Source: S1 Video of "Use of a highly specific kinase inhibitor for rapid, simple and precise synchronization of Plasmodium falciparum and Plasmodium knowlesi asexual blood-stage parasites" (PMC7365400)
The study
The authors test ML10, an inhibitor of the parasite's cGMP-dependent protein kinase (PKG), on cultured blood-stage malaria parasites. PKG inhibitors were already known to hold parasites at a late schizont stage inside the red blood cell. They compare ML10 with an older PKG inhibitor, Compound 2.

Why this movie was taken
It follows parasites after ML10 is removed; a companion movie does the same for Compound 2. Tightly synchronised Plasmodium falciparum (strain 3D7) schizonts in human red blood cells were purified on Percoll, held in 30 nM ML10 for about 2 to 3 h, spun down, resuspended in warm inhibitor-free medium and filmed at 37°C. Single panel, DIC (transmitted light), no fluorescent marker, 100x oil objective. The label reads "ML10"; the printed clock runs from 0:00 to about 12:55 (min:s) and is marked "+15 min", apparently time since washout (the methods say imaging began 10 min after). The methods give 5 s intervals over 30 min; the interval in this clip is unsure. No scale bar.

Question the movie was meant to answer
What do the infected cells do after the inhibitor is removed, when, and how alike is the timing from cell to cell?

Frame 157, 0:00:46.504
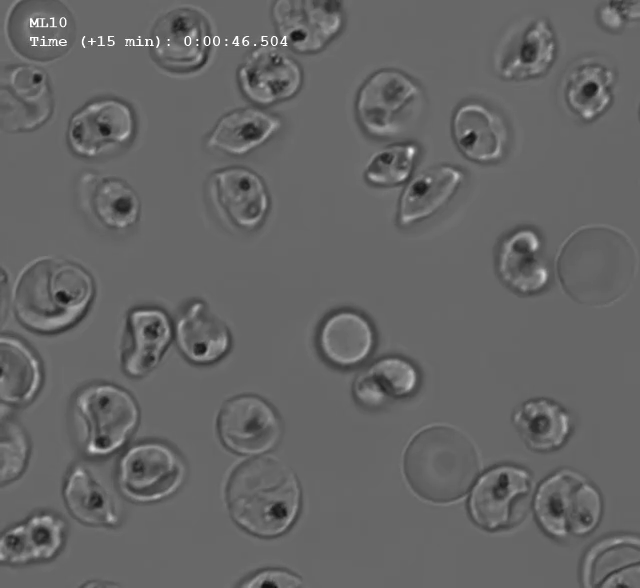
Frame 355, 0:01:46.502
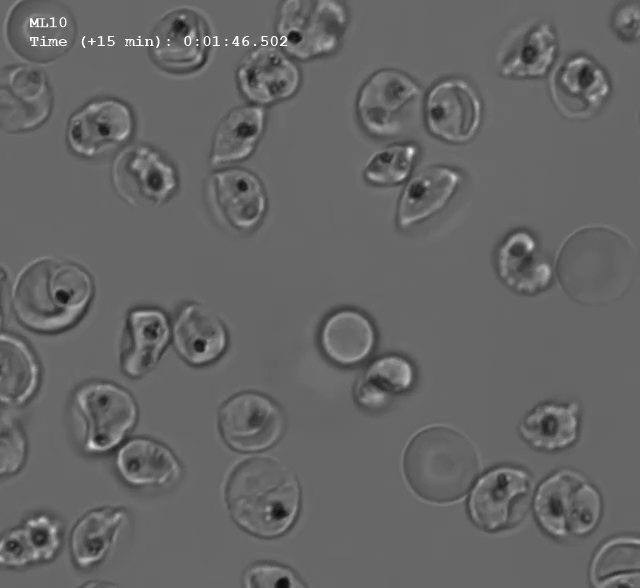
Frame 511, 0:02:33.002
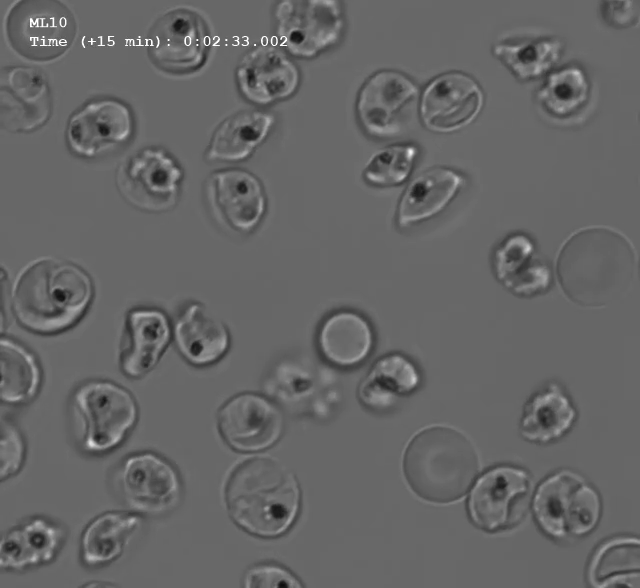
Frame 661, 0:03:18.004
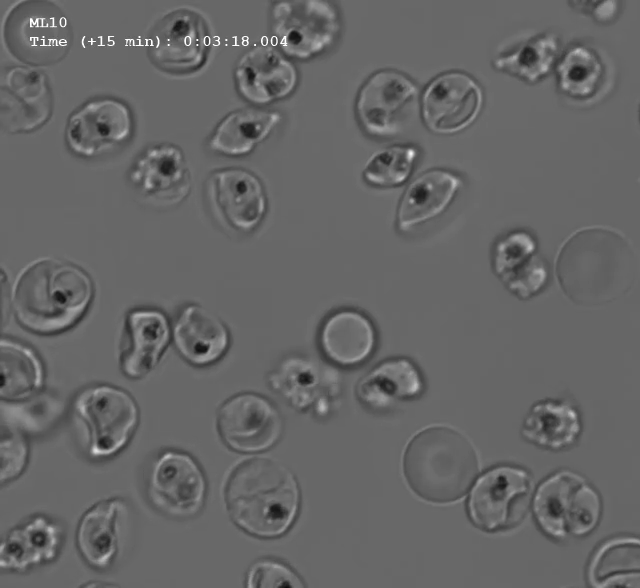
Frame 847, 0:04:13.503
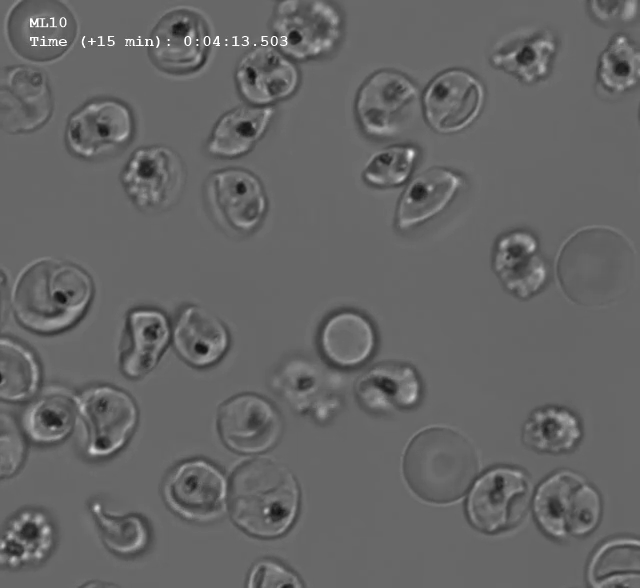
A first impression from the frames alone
Two later responders remodel minutes before bead separation, an earlier step the notes missed. Seen: the doubly pigmented cell is a smooth C or kidney shape from the start to about 2:13. By 2:33 it is two distinct lobes with a cleft, and it then turns granular and scalloped by steps without ever regaining the smooth form. Over the same interval the two-lobed cell changes from an ellipse crossed by a straight dark bar to a broader, mushroom-like shape with a central pigment mass. They release at about 8:46 and 5:04, so the change comes roughly 6 and 2.5 minutes earlier. Known: vacuole changes can precede release by minutes. Inference: this may be vacuole rounding or first breach, which would make the final bead separation a late dismantling step and explain why it lasts only 10 to 25 s. It would also mean the wait is not silent.

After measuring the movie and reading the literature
One malaria cell reshapes early; breach untested
One infected red cell opens a cleft about six minutes before bursting, largely closes it, then slowly becomes lumpy, and it stays two-lobed until about nine seconds before release, so the early change does not look like the vacuole rounding up; whether a membrane leaked then cannot be seen, and the second named cell mostly just turns.

The claim needs a test this movie cannot give: a vacuole marker. A second test, whether the late bead step always shows the published loss of contrast, came out against it in 3 of 5 cells.

The first reader proposed that two cells show an early step, vacuole rounding or first breach, so that the final separation into beads is only a late dismantling.

One of the two named cells changes abruptly. The doubly pigmented cell is a smooth C until 2:42; then within one or two saved frames a cleft opens and its area falls 9.7%, ten times its own usual scatter. Reference objects neither move nor lose focus. The event is mostly undone: by f601 the match to the pre-event image is 0.96 and the outline has filled in by f691. A slower, lasting lumpiness then develops, mostly after the flagged window. So "never regains the smooth form" is partly wrong.

The other cell drifts in shape from frame 1 without a step. A changing turn improves the match but does not explain all of the change, and its clear mushroom form comes after the window. I read it mainly as turning, with less confidence than for the first cell.

Against vacuole rounding at 2:33: the first cell becomes more lobed, not rounder, and stays two-lobed until f1721; in the next 1.5 s it becomes a round bag of beads and opens about 9 s later. In 5 of 5 responders viewed closely, two here and three after Compound 2, a sudden rounding or bead step falls about 9-36 s before release. Published DIC work reports rounding, then sudden contrast loss at vacuole rupture. Contrast falls that way in 2 of 5; in 3 of 5 it rises, so the late step may mix rounding and rupture, and its membrane identity is open.

An early small breach is weaker but not excluded. The 6% contrast dip at the cleft recovers, yet a lasting halo loss follows at f901-1201, and a reporter study found about 6 min from vacuole rupture to release.

That the wait is not silent is correct and known: a 6.8 min series of shape changes leading to the 'flower' form was reported in 2013. The source paper uses its videos only for timing. The early cleft was absent in 0-of-3 form, that is, in none of three Compound 2 responders; an automatic search was inconclusive, and two other responders showed area drops nearly as large. What is left is one largely reversible cleft in one unmarked cell, cause untested.

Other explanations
1. Vacuole rounding at 2:33-2:57. For: right minutes. Against: C gets more lobed, largely reverts, and rounds only at f1726. PKG-arrested schizonts are often already rounded (59.6% with C2). About 8%.

2. First small breach or leak of the vacuole. For: abrupt step; 6% contrast dip; lasting halo loss later, f901-1201; a reporter study gives about 6 min from vacuole-membrane rupture to release in natural egress. Against: the dip recovers and C stays two-lobed for six more minutes. Untestable without a marker. About 17%.

3. Pivot or out-of-plane rotation of C alone. For: upper lobe shifts a few pixels, partial return. Against: later lumpiness is not undone. It may be the cause of the snap itself, about 40%, overlapping the best reading.

4. Stage jump, refocus or codec keyframe. Against: references still and equally sharp, control contrast flat. Under 3%.

5. Ordinary area fluctuation. For: sustained drops of 6-8.5% also appear in responders R (f21, f811-821) and C2 d (f305-393) in a rougher segmentation. Against: in C it is ten times that cell's own step scatter and a cleft is visible. About 10%.

6. T really remodels early. For: pigment, texture and match change beyond in-plane rotation. Against: smooth drift from frame 1, no step. About 30%.

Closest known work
Nearest: PMC3564835 (Glushakova 2013, passages opened): pre-egress shape changes to a 'flower' form, 6.8 +/- 0.6 min, n = 55. Same kind and timing as C's slow lumpy change; differs in having no PKG washout.

PMC5500368 (SERA5, passages opened): PKG-inhibitor washout with DIC; transient rounding and vacuole swelling, then sudden contrast loss with visible mobile merozoites = vacuole-membrane rupture. Similar to the late step here, but the contrast-loss sign was measured in only 2 of 5 cells.

PMC11731718 (PP1, passages opened): vacuole reporters; irregular about 13 min, rounding 1-2 min, rupture, then about 6 min to release. This is essentially the reporter experiment the first reader proposed, in natural and induced egress, and it supports rival 2 on timing.

PMC13183284 (passages opened): vacuole membrane ruptures at one site, then red-cell rupture. PMC3649973 (passages opened): PKG block prevents SUB1 discharge.

Left as new: only a largely reversible cleft in one unmarked cell, not described in the passages read.

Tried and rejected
- Whole-field thresholding of 15 cells: masks merged or dropped out; not used.
- Automatic search for sustained area drops in 17 cells: 9 untestable, including C (the positive control) and all 4 non-releasers; 8 responders measurable, some with few frames; R (up to 8.5%) and C2 d (up to 7.6%) show drops near C's size. Neither presence nor absence is claimed.
- Band-pass texture of C did not register the visible lumpiness: about 7 throughout, with a dip near f1000 when debris drifted past.
- 45 s lagged correlation: C 0.90-0.91 around f526-601, but controls reach 0.87-0.92, so it does not isolate the event.
- Phase-correlation spikes at f236, f291, f621: probable registration jumps.
- Contrast loss as a uniform sign of the late step: came out against in 3 of 5 cells, so my first identification of bead separation with vacuole rupture is withdrawn as a general claim.
- Most other ML10 responders are already scalloped at frame 1, so their transition cannot be tested.

